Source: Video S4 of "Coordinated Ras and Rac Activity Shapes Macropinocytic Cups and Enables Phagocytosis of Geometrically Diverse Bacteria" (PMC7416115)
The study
The authors study RGBARG, a protein with RCC1, RhoGEF, BAR and RasGAP domains, in the amoeba Dictyostelium discoideum. They disrupt its gene (rgbA) and test how the cells take up fluid and particles, and how they move.

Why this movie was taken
Engulfment and migration use much of the same machinery, so the mutant was also tested for chemotaxis. Cells were placed in a well cut in 1% agarose-HL5, 5 mm from a parallel well holding 0.1 mM folate, and filmed under the agarose after about 3 h. Left panel: Ax2, the parental laboratory strain. Right panel: RGBARG-, the knockout made in Ax2. No fluorescent marker is described; the methods give widefield imaging with a 20x phase objective. One frame every 30 s; the printed clock runs from 0.0 to 59.5 min. Scale bar 50 µm. The positions of the wells and the gradient direction are not marked in the frames.

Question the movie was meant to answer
How do cells with and without RGBARG move in a folate gradient, in speed, direction and cell shape?

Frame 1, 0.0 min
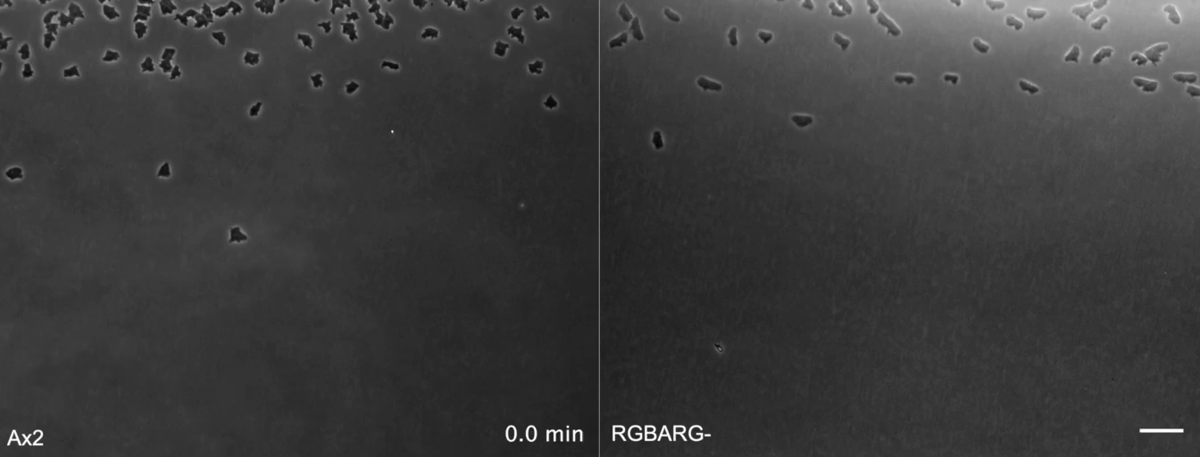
These are growing-stage Dictyostelium amoebae, squeezed flat between agarose and the surface beneath and seen unlabelled by phase contrast. In the wild they hunt bacteria, which release folate. From other work, a folate receptor acts through G proteins to activate Ras and Rac, so Arp2/3-driven actin pushes out the front while myosin II retracts the rear. The same Ras and Rac patches shape macropinocytic and phagocytic cups. RGBARG's RhoGEF and RasGAP domains suggest that it promotes Rac activity while restraining Ras, so the knockout tests whether a cell without it can still confine protrusion to one front and steer it.

After about 3 h, both strains have already crawled under the agarose. Most cells remain in a crowd, presumably nearest their well, with a few pioneers in the empty territory beyond, probably up the folate gradient. Shape already differs: Ax2 cells are compact and angular, with several short projections suggesting small competing protrusions, whereas many RGBARG- cells are smoother and bar-shaped, often with the long axis across the presumed gradient. That could mean one broad leading edge, but a still cannot show which side is advancing. Fewer mutants are in view, which could reflect loading or migration, so speed and direction remain open.

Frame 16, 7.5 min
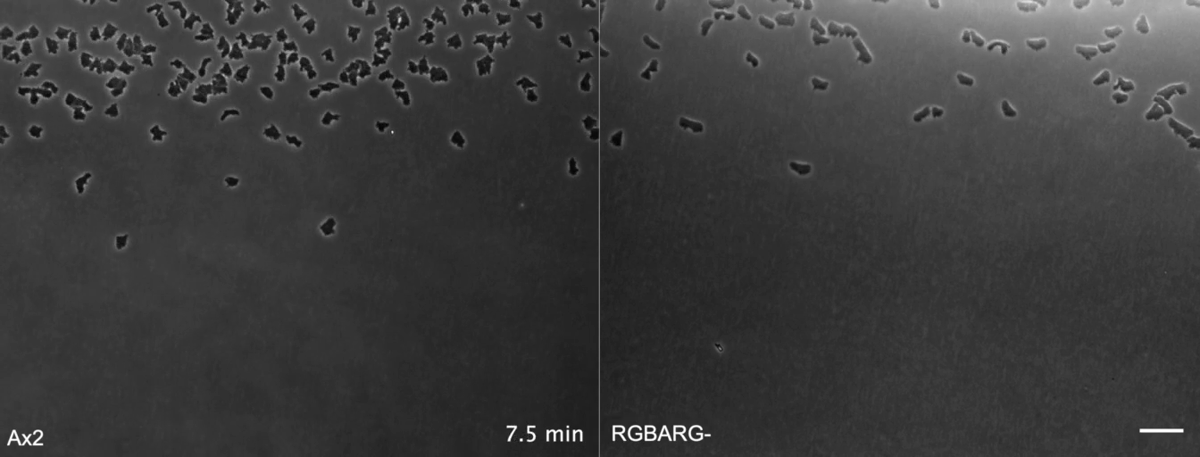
Ax2 is advancing faster than the mutant, and many more parental cells have entered the open territory as a broad wave. Two Ax2 pioneers each gained about 80-85 µm away from the crowd, at 12-13 µm/min, but two others covered about 80-105 µm almost entirely sideways, so their steering is loose. Their outlines keep changing as corners extend and withdraw, consistent with competing actin-driven protrusions.

The RGBARG- leaders manage about half that speed. The foremost went nearly straight for about 55 µm, broadside-on, and its bar shape largely persisted. Another, elongated along the direction of advance, drifted about 47 µm sideways, again broadside. This supports the single-wide-front reading: the long flank is probably the leading edge. Without the RasGAP, active Ras may spread laterally along that front, while loss of RacGEF activity could weaken its push; neither is visible here. Mutants still leave the crowd, so motility and probably folate sensing persist, though a few tracks cannot yet rank chemotactic accuracy.

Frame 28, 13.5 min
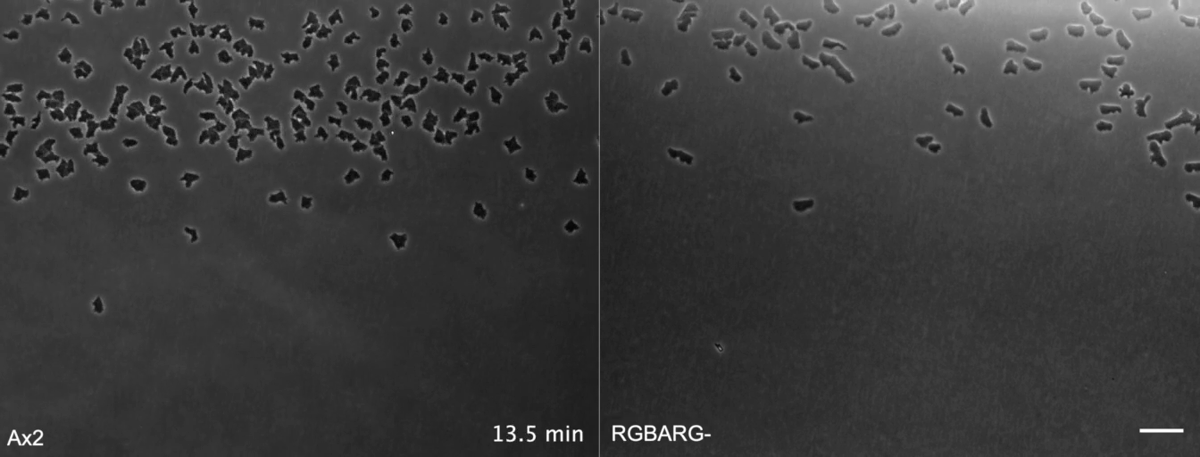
RGBARG- cells seem to lack speed more than direction. Most isolated mutants and touching pairs, including the leader, gained about 30-43 µm away from the crowd, at roughly 5-7 µm/min, on nearly straight paths whose headings differ by up to about 30°. The leader stayed a bar advancing broadside. The mutant that had been drifting sideways has left the view, but another swings its bar to lie along the direction of advance and also slips sideways, about 26 µm flank first for 10 µm of gain, as a wide front with an entrenched heading would. In other work, raised Ras activity also makes Dictyostelium fan-shaped (PMC9563996); here that link remains a guess.

Ax2 pioneers cover 10-14 µm/min, but divide it differently: the leader and several others gained 60-80 µm of ground, while two drifted almost entirely sideways. Their outlines are rebuilt every minute, as expected when small protrusions compete and the winner sets the heading. Behind them the Ax2 crowd's edge advanced some 50 µm, so the speed advantage belongs to the population, although crowding and self-made folate depletion may also help push it outward.

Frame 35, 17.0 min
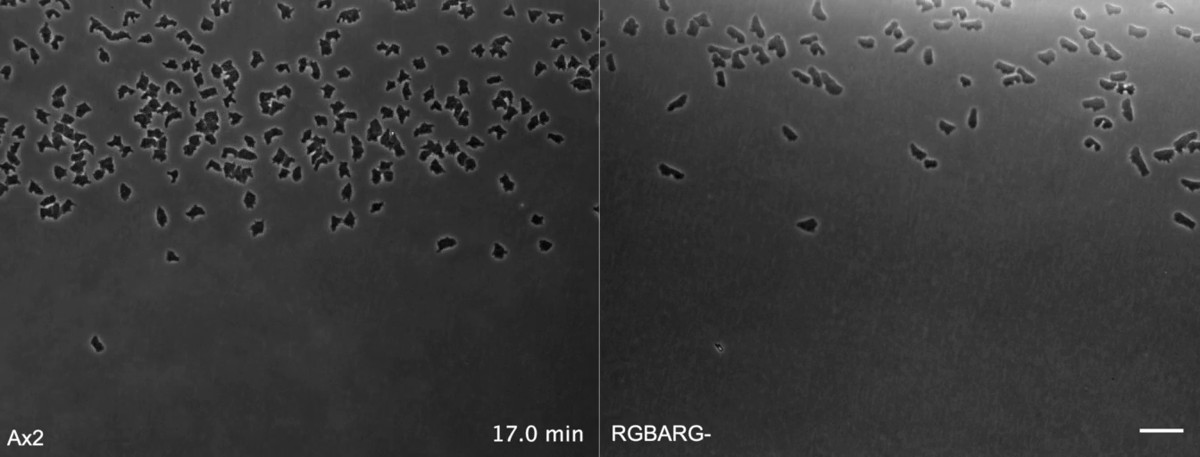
RGBARG- cells now give clearer evidence that the broad flank is the leading edge, because their heading turns with the tilt of the bar. Three tilted mutants each moved about 20-25 µm roughly at right angles to their long axis, one of them after lengthening into a slanted bar. The mutant lying along the direction of advance keeps slipping sideways. A wide front probably commits the cell to its own axis, so folate may have to swing the whole edge, and headings diverge as the tilts do. Speed stays near 4-7 µm/min.

Ax2 pioneers still cover about 10-15 µm/min. The leader zigzags but gains some 45 µm, as if alternating small protrusions average out toward the gradient, while another runs about 55 µm almost entirely sideways. Behind them the crowd's edge advances roughly 30 µm, its contacts forming and breaking. Ax2 is thus faster, though not uniformly better aimed.

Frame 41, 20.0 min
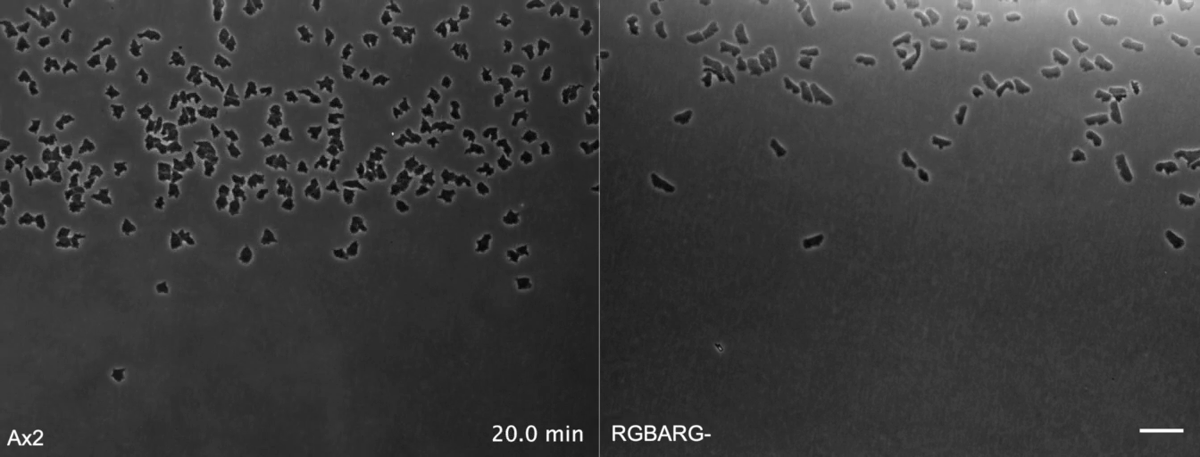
RGBARG- cells can swing their broad front without breaking it up, so they turn gradually rather than by choosing a new protrusion. The mutant leader spreads from a wedge into a flat bar, then tilts as it advances about 20 µm at a steady 6-7 µm/min. One end of the edge probably outpaces the other, perhaps a biased actin-driven push within a single Ras/Rac domain. Two left-hand neighbours still move about 15-20 µm broadside, while two mutants lying along the direction of advance slip sideways with almost no gain. A bar behind them shortens, so the elongated shape is not fixed.

Ax2 cells again cover 13-15 µm/min. The leader and two other pioneers each gain about 35 µm, but two neighbours run sideways in opposite directions, which argues for loose individual steering rather than a tilted gradient. One pioneer bends into an L and is compact again within 30 s, fitting rapid competition between protrusions. The crowd's edge advances a further 25-30 µm.

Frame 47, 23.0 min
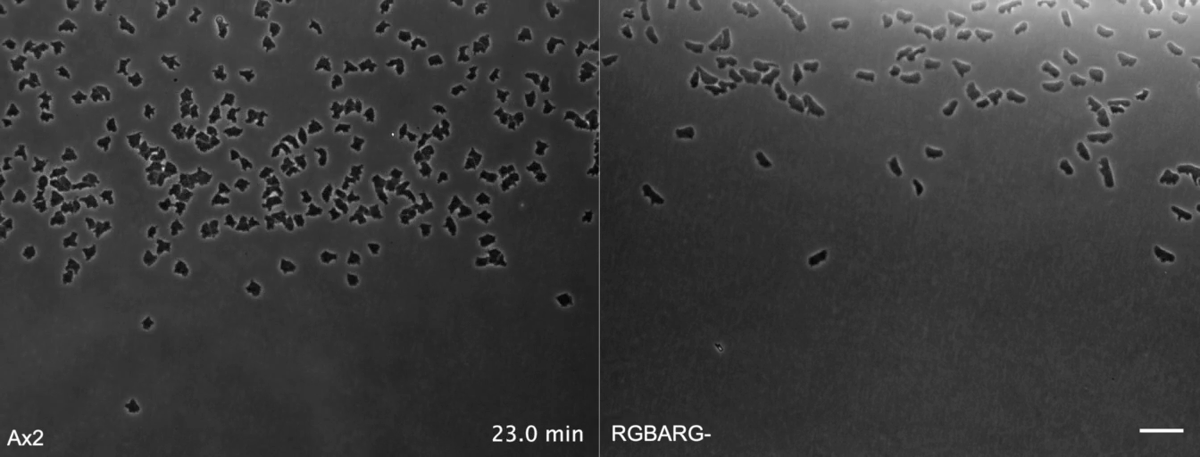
Ax2 cells can hold a heading for minutes while constantly rebuilding their outlines, so the earlier contrast between Ax2 zigzags and mutant persistence was too sharp. The leader advances about 36 µm, the next pioneer 42 µm, both on nearly straight tracks. The fastest pioneer covers about 50 µm (17 µm/min), but mostly sideways: a stable polarity, not necessarily one aimed by folate. Behind them cells clump and separate as the crowd edge gains about 25-30 µm.

RGBARG- cells still manage only 5-7 µm/min, flank first. The leader tilts further while advancing about 18 µm; a left-hand neighbour swings its oblique bar square to the direction of advance and gains about 20 µm. One inclined mutant creeps sideways and slightly back toward the crowd, also broadside. An established wide front, probably a self-sustaining Ras/Rac domain, can therefore sometimes override the cue, which weakens my earlier suggestion that direction is largely spared.

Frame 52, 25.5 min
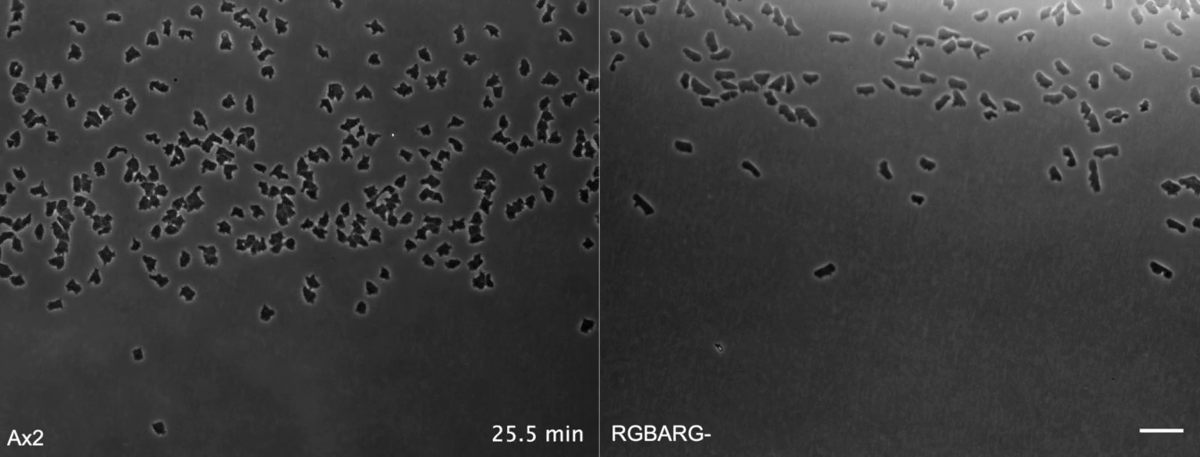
RGBARG- fronts stay broad but are not permanently locked. One mutant that was stretched along the direction of advance shortens into a compact cell by 24 min, then gains most of another 10 µm straight ahead, so an elongated domain can be dismantled within about a minute. Elsewhere heading still follows tilt: the leader and three other inclined bars, one of them lengthening, each cover about 16-18 µm (6-7 µm/min), and oppositely tilted cells drift to opposite sides. The inclined mutant that was creeping back continues, flank first, and loses about another 7 µm as it rejoins the crowd, so a set front can hold even a heading away from the advance.

From other work, Ax2 already lacks the RasGAP NF1 (PMC4374526). Losing RGBARG probably removes a second brake, leaving Ras to spread more readily along the edge.

The three Ax2 pioneers again manage about 15 µm/min, slanting but gaining roughly 25-36 µm. In the crowd, cells become angular, notched or crescent-shaped within 30 s and keep exchanging contacts. Some notches may be macropinocytic cups, though competing protrusions would look similar.

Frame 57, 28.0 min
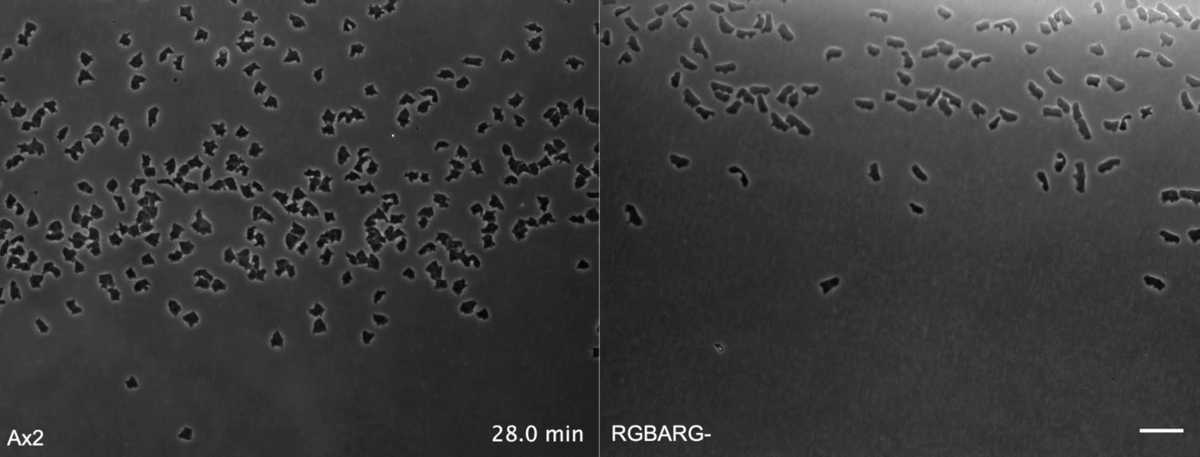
Bent RGBARG- cells suggest that a wide front need not be pushed evenly along its length. One slanted bar lengthens from about 28 to 35 µm and curves into an arc by about 27.5 min while still moving flank first, its hollow facing the direction of travel and its middle thinning between two swollen ends, as if the ends outran the middle. Its left-hand neighbour thickens from a slim bar into a wedge. Uneven actin push, perhaps from a Ras/Rac domain weakening in places, could explain both; a slow-forming cup is an alternative. The arched front thus comes close to splitting, but neither cell divides or speeds up, and most isolated mutants still cover 11-17 µm (4-7 µm/min), including the leader, tilted as before.

Ax2 pioneers again move about 13-14 µm/min but share no heading: the leader runs 33 µm almost wholly sideways, gaining only about 7 µm, while the next gains some 33 µm nearly straight ahead. The cells along the crowd's edge advance roughly 25-30 µm, so the population keeps its outward bias despite loose individual steering.

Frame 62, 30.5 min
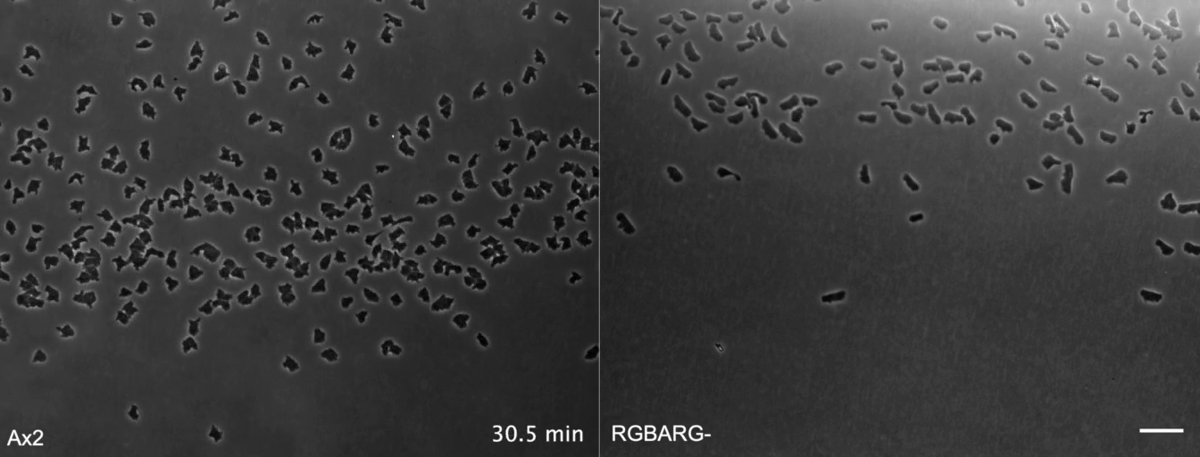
RGBARG- cells can bring a wide front round to face the direction of advance without breaking it up. The leader and a distant mutant near the right edge began with opposite tilts, yet both flattened into bars almost square to the advance while gaining about 15 µm, still only 6 µm/min. A third, nearly upright mutant shortens and comes round to face the advance too. Rotation from opposite sides toward one orientation suggests folate can bias one end of a Ras/Rac front, so steering is slow rather than lost. It is incomplete: an upright mutant still slips sideways. In the arched cell one end wins, and the other is drawn out into a thin tail; the cell drifts roughly 14 µm sideways with no gain. A wide front can therefore break into two rivals, and the unclosed hollow weakens the cup idea.

The Ax2 leader runs another 33 µm entirely sideways, while the next pioneer gains 35 µm nearly straight ahead and closes on it. Both move at 13-14 µm/min, so speed and aim are separable. The crowd's foremost cells gain about 30 µm.

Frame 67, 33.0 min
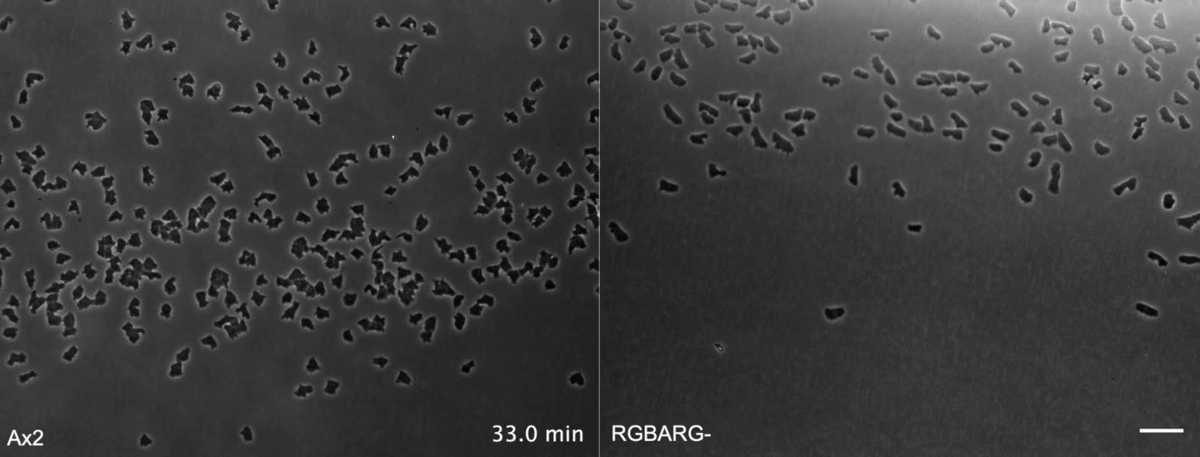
RGBARG- cells can shorten their broad front without gaining or losing much speed, so front width alone probably does not explain their slowness. The leader contracts from about 30 to 20 µm between 31 and 32 min, widening a little again by 33, yet moves about 19 µm straight ahead (7-8 µm/min). A slanted mutant behind it likewise becomes compact and irregular while covering about 17 µm. The Ras/Rac domain may have shrunk while push per unit of edge stayed weak, though contractility or adhesion could limit speed instead.

Near the right edge one mutant stops almost completely and draws in, its flattened area falling by about a third, as a cell rounding up for mitosis would. The distant right-hand mutant tilts again after its earlier flattening, so that rotation may have been wobble rather than folate steering. Two upright mutants still slip 12-14 µm sideways with almost no gain.

One Ax2 pioneer again runs about 36 µm wholly sideways, and the other overtakes it by gaining some 32 µm; both move at about 14 µm/min. Several leading cells of the crowd gain roughly 30 µm, so the outward bias persists.

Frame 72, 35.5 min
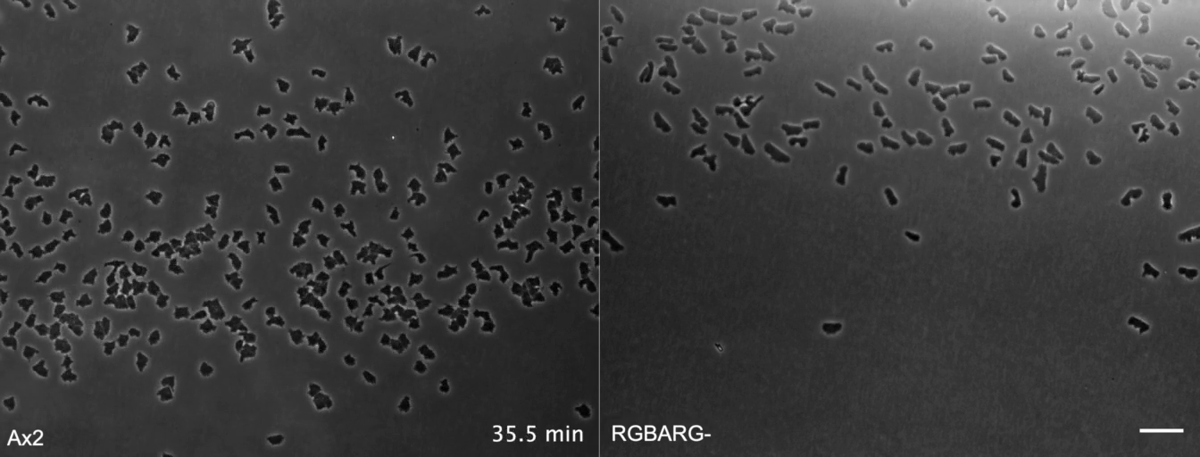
RGBARG- fronts can reverse a cell as well as turn it. The once-arched mutant, now compact, pushes its front back toward the crowd and loses about 10 µm of ground by 35.5 min, so a self-sustaining front can point away from the advance. The leader keeps re-forming its shape, with a pointed wedge at 34 min and a flat-edged bar by 35.5, while gaining about 17 µm (7 µm/min), so shape and speed remain separable. The distant right-hand mutant stays tilted and moves about 20 µm roughly at right angles to its bar, fitting front-led heading. An upright mutant again slips about 12 µm sideways. The rounded mutant near the right edge stays put, then elongates and pinches at its waist by 35.5 min, probably a cleavage furrow.

One Ax2 pioneer leaves the view; the other again runs about 33 µm mostly sideways, gaining only 7 µm. Crowding does not generally halt Ax2: clumps advance roughly 25-30 µm while members reshape and swap contacts within 30 s, and one touching pair gains about 28 µm. Two cells that run into each other from either side gain only about 12-17 µm, so collision costs them some ground.

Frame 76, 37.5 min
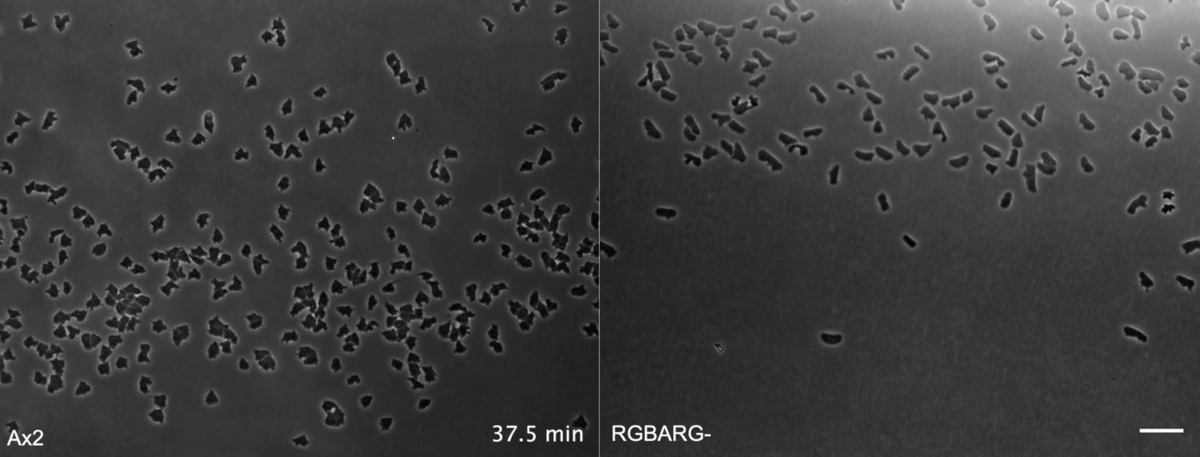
An RGBARG- cell completes cytokinesis near the right edge. Its deep furrow at 36.0 min separates two ragged daughters by about 37.5 min, without a long tether, so this mutant's standstill since about 31 min was mitosis and not a migration defect. The once-arched mutant keeps crawling back toward the crowd, losing about 12 µm more beside a neighbour. Elsewhere several neighbouring bars at the crowd's edge advance abreast, flank first, by about 10-14 µm, so wide-front motion is not peculiar to pioneers. The leader stays a flat-edged bar and gains about 12 µm (6 µm/min). The distant right-hand mutant lengthens into a slanted bar, yet moves only about 12 µm, again suggesting that a broader Ras/Rac front does not buy speed. Two upright mutants slip about 10 µm sideways.

Ax2 crowds keep moving while their cells rearrange. Two touching pairs ahead of the crowd each gain about 20-25 µm, and a packed clump behind advances about 25 µm while its members swap neighbours within 30 s. Short files form and break across the advance, more like collisions than the head-to-tail cAMP streams of starved cells. One pioneer again runs about 29 µm purely sideways.

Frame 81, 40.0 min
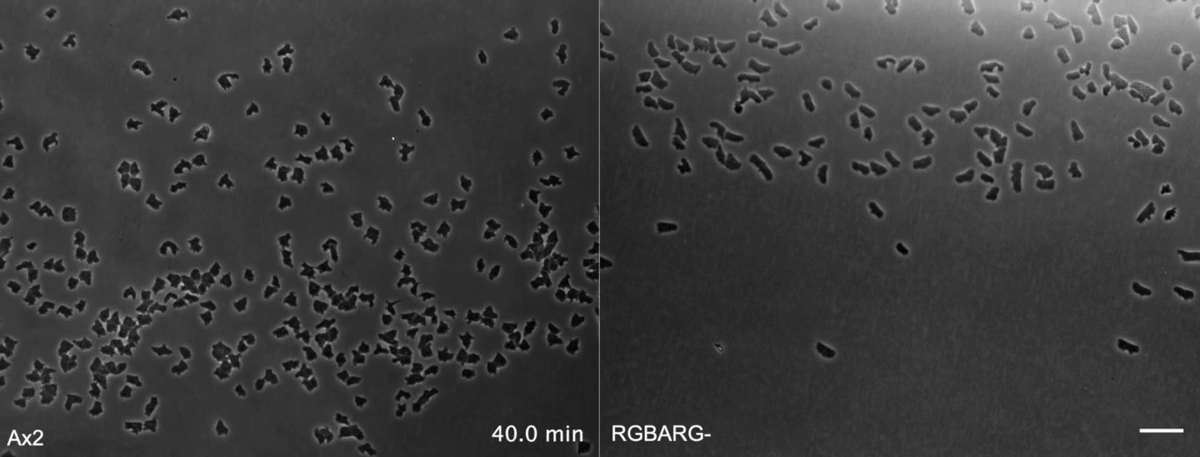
RGBARG- cells can turn their broad front toward the gradient slowly while still moving. An upright mutant that had been slipping sideways tilts and now gains about 10 µm. The leader tilts too, covering about 15 µm roughly at right angles to its bar, and oppositely tilted cells still drift to opposite sides. The distant right-hand mutant shortens yet covers about 17 µm, more than when it was longer, so front width again does not set speed.

Near the right edge, the two daughters spread and crawl apart, about 27 µm between centres by 40.0 min. They regain motility within about two minutes of separating, one along the advance and the other back toward the crowd.

One isolated, oversized Ax2 cell, about 190 µm² against a typical 120, stretches into a thin-necked dumbbell some 47 µm long by 39.5 min, then hooks round within 30 s as one end is pulled in. It was already a single body at 38 min, so two fronts probably pulled against each other until one lost. The trailing clumps link into an oblique band while advancing about 30-35 µm, so Ax2 progress survives constant reshuffling.

